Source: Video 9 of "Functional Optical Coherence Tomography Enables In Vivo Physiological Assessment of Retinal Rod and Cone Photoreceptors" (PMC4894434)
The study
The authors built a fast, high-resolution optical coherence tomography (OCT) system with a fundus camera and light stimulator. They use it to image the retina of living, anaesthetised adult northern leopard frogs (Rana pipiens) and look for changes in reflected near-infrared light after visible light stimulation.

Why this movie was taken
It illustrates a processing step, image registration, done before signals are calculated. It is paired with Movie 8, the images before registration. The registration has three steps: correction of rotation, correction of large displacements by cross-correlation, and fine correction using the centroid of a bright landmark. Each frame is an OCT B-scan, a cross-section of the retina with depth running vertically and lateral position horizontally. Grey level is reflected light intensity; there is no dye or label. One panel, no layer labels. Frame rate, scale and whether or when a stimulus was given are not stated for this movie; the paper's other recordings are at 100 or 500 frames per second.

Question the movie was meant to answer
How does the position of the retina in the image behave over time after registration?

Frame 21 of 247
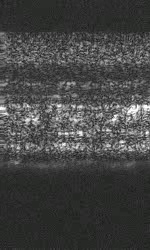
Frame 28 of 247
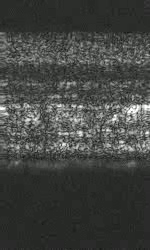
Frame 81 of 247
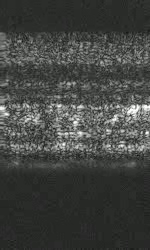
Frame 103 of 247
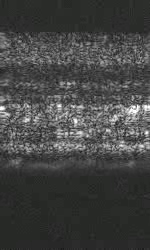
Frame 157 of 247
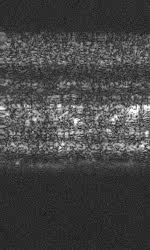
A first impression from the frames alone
The photoreceptor band alone switches to a new scattering pattern and does not switch back. Seen: in the kymograph two mid-depth lines, steady since frame 1, end at about frames 99-102, while the line at the band's inner edge runs on to the end. The contact sheets show the mid-depth patch, deep row and texture rearranging between frames 92 and 106, while the outer plexiform texture keeps its earlier repertoire and the layer borders do not move. Known: photoreceptors absorb visible light and outer-segment optical changes can alter near-infrared interference. Inference: probably a light response in the outer segments, inside a movie meant only to show registration. No stimulus is marked, so a mechanical slip specific to this layer is not excluded.

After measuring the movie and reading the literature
Flash response of photoreceptors inside a registration demo
At about frame 101 the fine reflection pattern of the light-sensing outer segments changes abruptly and does not return, while the inner retina keeps its pattern; this is very probably the flash response the paper itself reports, left unlabelled in a movie made to show image alignment.

What cannot be tested comes first: no text states that a flash was given in this recording, and the paper supplies no unstimulated movie. The cause below is inferred; the change itself is measured.

The first reader saw a real event. In this one recording the speckle of the outer photoreceptor band is replaced at about file frame 101 and does not return. I scanned every possible boundary for loss of phase-matched correlation, because all layers cycle with a period near 28 frames, probably pulse or breathing. The outer segment shows one peak, 0.239, against at most 0.028 elsewhere; at frame 101 the inner plexiform, inner nuclear and outer plexiform layers show no loss. All 6 of 6 columns take part. The event is in the unregistered companion movie too, aligned on inner retina alone, so registration did not make it.

Applying the authors' own 3 SD rule, 6.1% of outer-segment pixels brighten and 6.0% dim, against about 1.2% in each of two null intervals; plexiform pixels stay at 0.3% or less soon after the switch. Mean brightness does not step. This is the signature the paper reports for a flash: confined to outer segments, mixed in polarity and sustained. In 3 of 3 other stimulated movies the change is concentrated in the same band. The no-flash control in Figure 3 has no abrupt onset. I infer a flash response at 94%.

Several measurements narrow the claim. 'The photoreceptor band alone' is slightly too strong: RPE-level rows change as much, the inner-segment edge a little, the choroid slightly, and plexiform pixels reach about 1% by the end. The change takes about eight frames to settle, and without a frame rate it cannot be compared with the reported onset below 4 ms. The onset lies 40% through the file, unlike Figures 3 and 4. A light-free slip of this layer remains possible, at about 3%.

I looked for something beyond the paper. Axial shifts barely restore the correlation, and a tendency toward the inner retina is inconsistent between depths and columns. If real, it would fit outer-segment shrinkage already described.

Conclusion: a clean, real observation, plausibly interpreted, that is the source paper's headline finding. What remains is practical: Movies 8 and 9 give raw images, with a built-in inner-retina control, for a response the paper otherwise shows mostly as maps and traces. Nothing about its mechanism is tested here.

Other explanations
1. Layer-specific mechanical slip without light: about 3%. Not excluded by this movie alone. Against: Figure 3 control shows no abrupt onset, only slow signals after about 2.5 s. 
2. Eye movement, out-of-plane shift or splice: about 2%. For: rows 158-170 lose a little correlation (0.032). Against: IPL, INL and OPL show no loss at 101. 
3. Registration artefact: about 1%. Against: same event in unregistered Movie 8 aligned on inner retina. 
4. Compression or repeated frames: under 1%. Repeats occur throughout, with one boundary only. 
As a mechanism, pure rigid axial displacement of the OS is not enough: allowing shifts barely restores correlation (row 114, 0.45 to 0.46). Movement of individual segments, which the authors propose, is not excluded.

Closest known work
Nearest: PMC4894434 (the source, opened): same animal, instrument, layer, polarity mix, step and persistence. Left as new: only that Movies 8 and 9 contain such a response unlabelled. 
PMC9013890 (opened, passages): review giving OS deformation as a source of the signal, frog rod OS shrinkage and Xenopus OS shortening of 100-200 nm; same phenomenon, other preparations. 
PMC11770343 (opened, passages): OS shrinkage by polarisation OCT under light adaptation; slower, not frog data, but cites frog studies. 
PMC12775420 (opened, passages): rapid rod OS contraction in rodents and humans by phase-resolved OCT; differs in species and nanometre phase readout. 
PMC4917604 (tried, not in the open collection). PMC11186825 (abstract only): prolonged multilayer optoretinography.

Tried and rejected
Splice, repeats, brightness jump. Registration artefact, tested on Movie 8. Rigid OS shift as sufficient. Coherent inward displacement by column, inconsistent. Stimulus timing for this recording: none found in the paper or supplement. My earlier figure of '14-29% changed pixels in the photoreceptor rows' covered peak rows only; Movies 1 and 5 edge rows are 6-12%.

